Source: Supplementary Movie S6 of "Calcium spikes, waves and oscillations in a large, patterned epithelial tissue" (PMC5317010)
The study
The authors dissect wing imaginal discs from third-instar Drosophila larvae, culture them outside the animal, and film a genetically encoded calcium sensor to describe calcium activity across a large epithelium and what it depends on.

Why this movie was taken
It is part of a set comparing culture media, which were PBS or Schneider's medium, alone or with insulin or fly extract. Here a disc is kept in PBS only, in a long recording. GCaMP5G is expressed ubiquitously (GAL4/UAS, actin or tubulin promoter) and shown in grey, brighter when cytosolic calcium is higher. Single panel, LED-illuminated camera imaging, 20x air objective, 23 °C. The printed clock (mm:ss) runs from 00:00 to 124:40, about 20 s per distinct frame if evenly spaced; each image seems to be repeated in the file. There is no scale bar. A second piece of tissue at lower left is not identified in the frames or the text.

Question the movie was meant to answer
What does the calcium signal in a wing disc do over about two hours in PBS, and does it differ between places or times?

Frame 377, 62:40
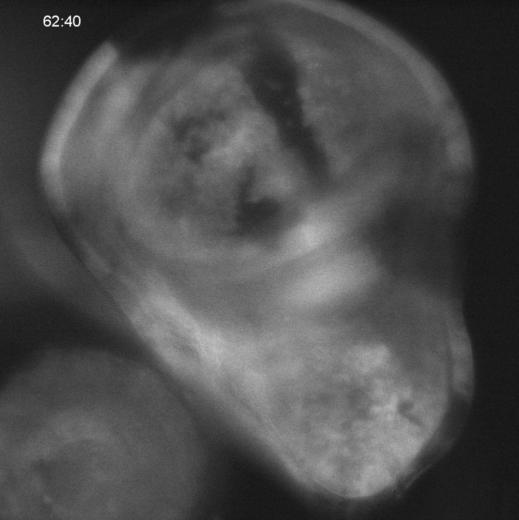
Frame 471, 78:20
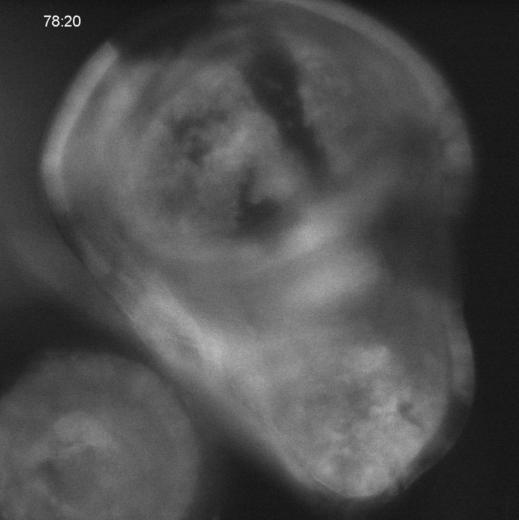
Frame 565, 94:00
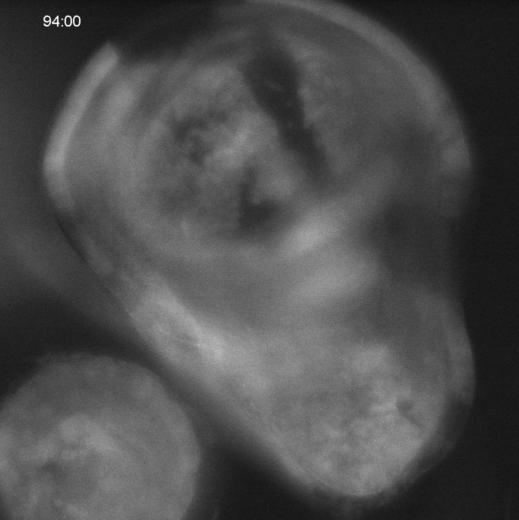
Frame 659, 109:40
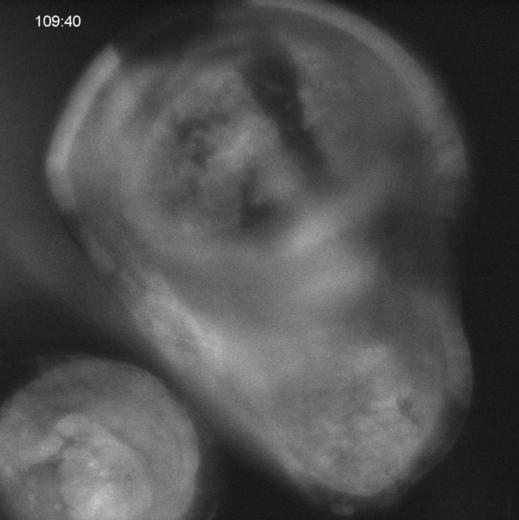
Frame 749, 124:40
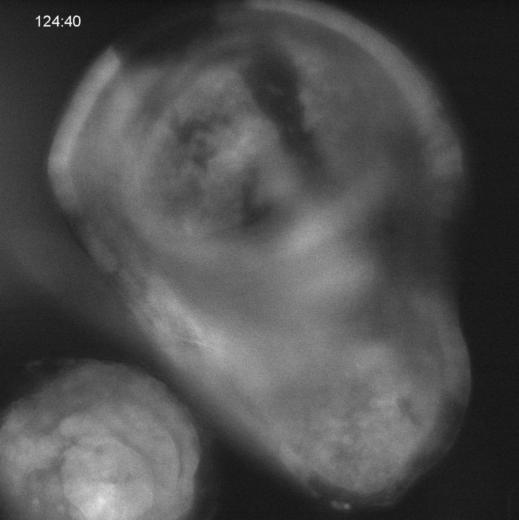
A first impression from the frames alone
Several distinct but closely spaced sites form a calcium hotspot in the neighbour. Seen: sharp spots appear in this one small zone at about 106:40, 110:20, 114:00 and 121:00, at slightly different positions while the mound beside them hardly moves, so they are not all one site. From 118:20 to 123:20 several sites there light in turn. Most of the remaining rim stays quiet. Inference: a local cluster of excitable cells, or short-range recruitment through gap junctions that does not grow into a wave. If this is a leg disc, a developmentally distinct group such as sensory organ precursors is one speculative candidate.

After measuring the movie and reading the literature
Calcium flashes cluster in a neighbouring tissue patch
In one two-hour recording in plain salt solution, a small patch of a neighbouring tissue gave 23 detected calcium flash peaks (about 19 separate flashes, at 6 to 11 spots) during the last 24 minutes, although the paper reports no activity in this solution.

What is missing comes first. This is one patch in one movie. No marker, second specimen or identified leg disc exists, and no cause was tested. Cell-to-cell recruitment, half of the first reader's inference, found no support: 9 of 9 permutation tests on 19 flash episodes were null. With so few events and 20-second sampling that does not disprove it.

The observation itself holds. A wing disc was filmed for two hours in PBS, in which the authors report a complete lack of calcium activity. A round tissue with concentric folds lies at lower left, probably a leg disc by shape (inference); Fig. 1A shows a similar disc beside a wing disc. In one patch between its mound and rim I count 0 flash peaks before 101 min and 23 after, with 2 negative peaks at the same threshold. They come from 6 to 11 fixed sites, depending on how close sites are merged. Three are lit together around 119 min and again around 122 min; four go dark and relight. Clustering exceeds chance at every merging distance tried, though it weakens from p 0.0003 to about 0.01. Artificial flashes were nearly all recovered in the quiet rim and in the patch before 100 min, so the silence there is real unless focus was worse than I simulated.

The patch is not uniquely active. Another 27 late detections lie elsewhere in the neighbour, including the mound, and the notum end of the wing disc gives 12 sharp flashes of at least ten times the noise from about 22 min on. Bare background gave none, which argues against debris. Hence the paper's statement of no activity in PBS does not hold for this movie. Its trace samples one point in the wing pouch, and the other PBS traces last minutes. I make no claim about PBS discs in general.

The best explanation is ordinary local calcium spiking in single cells or tiny groups, unevenly distributed. Late stress or raised basal calcium is a plausible trigger, but the tissue sharpens as it brightens, so focus cannot be excluded as a contributor to the apparent late change. The nearest opened paper, on the fly gastrula, already describes single-cell spikes that recur at one place, are denser in some regions and increase under stress. What remains new is only the setting.

Sensory precursors stay speculation. The five other movies opened showed no such cluster, but only S7a was measured, and Movie S1, which has a neighbouring tissue, was not opened. Repeats in identified leg discs with a cell-type marker would decide.

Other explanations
1) Focus or brightness artefact. As cause of the flashes 0.03: other rim sharpens as much and blurred injected flashes are recovered. As partial cause of the late onset 0.3: defocus beyond sigma 6 px was not simulated.
2) Drifting cell or debris 0.03: true of the early lower-left dots, but not of several sites lit at once and relighting; 0 detections off tissue in the background tested.
3) Gap-junction recruitment 0.15 (lowered): one burst at 118:00-119:00 looks ordered by eye, but 9 of 9 tests are null. Few events and 20 s sampling make the test weak, and no gap-junction block was made in this tissue.
4) Distinct cells such as sensory precursors or myoblasts 0.1: untested, no marker, no repeat; the leg-disc identity is itself inferred from shape.
5) Dying cells 0.15: recovery and re-firing argue against terminal death; no death marker.

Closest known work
Nearest: PMC4510484 (opened, passages). Drosophila gastrula: 97% of 1084 spikes in single cells, 3% spreading to 2-10 neighbours, mean 44 s with GCaMP, denser in some regions, often recurring at the same place, promoted by chemical or physical stress. The pattern is the same; what is left as new is only the setting: a late-onset cluster in one unidentified disc-like tissue in PBS.
PMC5317010 (source, opened): local spikes in wing discs in Schneider's or in vivo, said to be absent in PBS.
PMC8601605 (opened, passages): wing pouch single-cell spikes and multicellular transients; gap-junction inhibition gives spikes without agonist; no fixed local cluster in the passages read.
PMC4980486 (opened, passages): slow waves and local responses after injury in wing discs; here no wave.
PMC9450890 (not opened, abstract start only): cell-type specific oscillations in adult gut.

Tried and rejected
One moving cell (rejected: three sites lit at once). Defocus hiding a quiet rim (not supported: injections recovered). Ordered recruitment (0 of 9 objective tests positive). Only active zone (rejected: mound and wing notum end also flash). My own earlier figure of about 36 notum flashes (narrowed: most repeat or are slow or weak; 13 sharp episodes of at least 10 sd in the lower wing disc, 12 of them at the notum end). Repeat in the S7a neighbour (static speck). Literature searches for leg disc, sensory precursor and leg myoblast calcium gave no direct match.

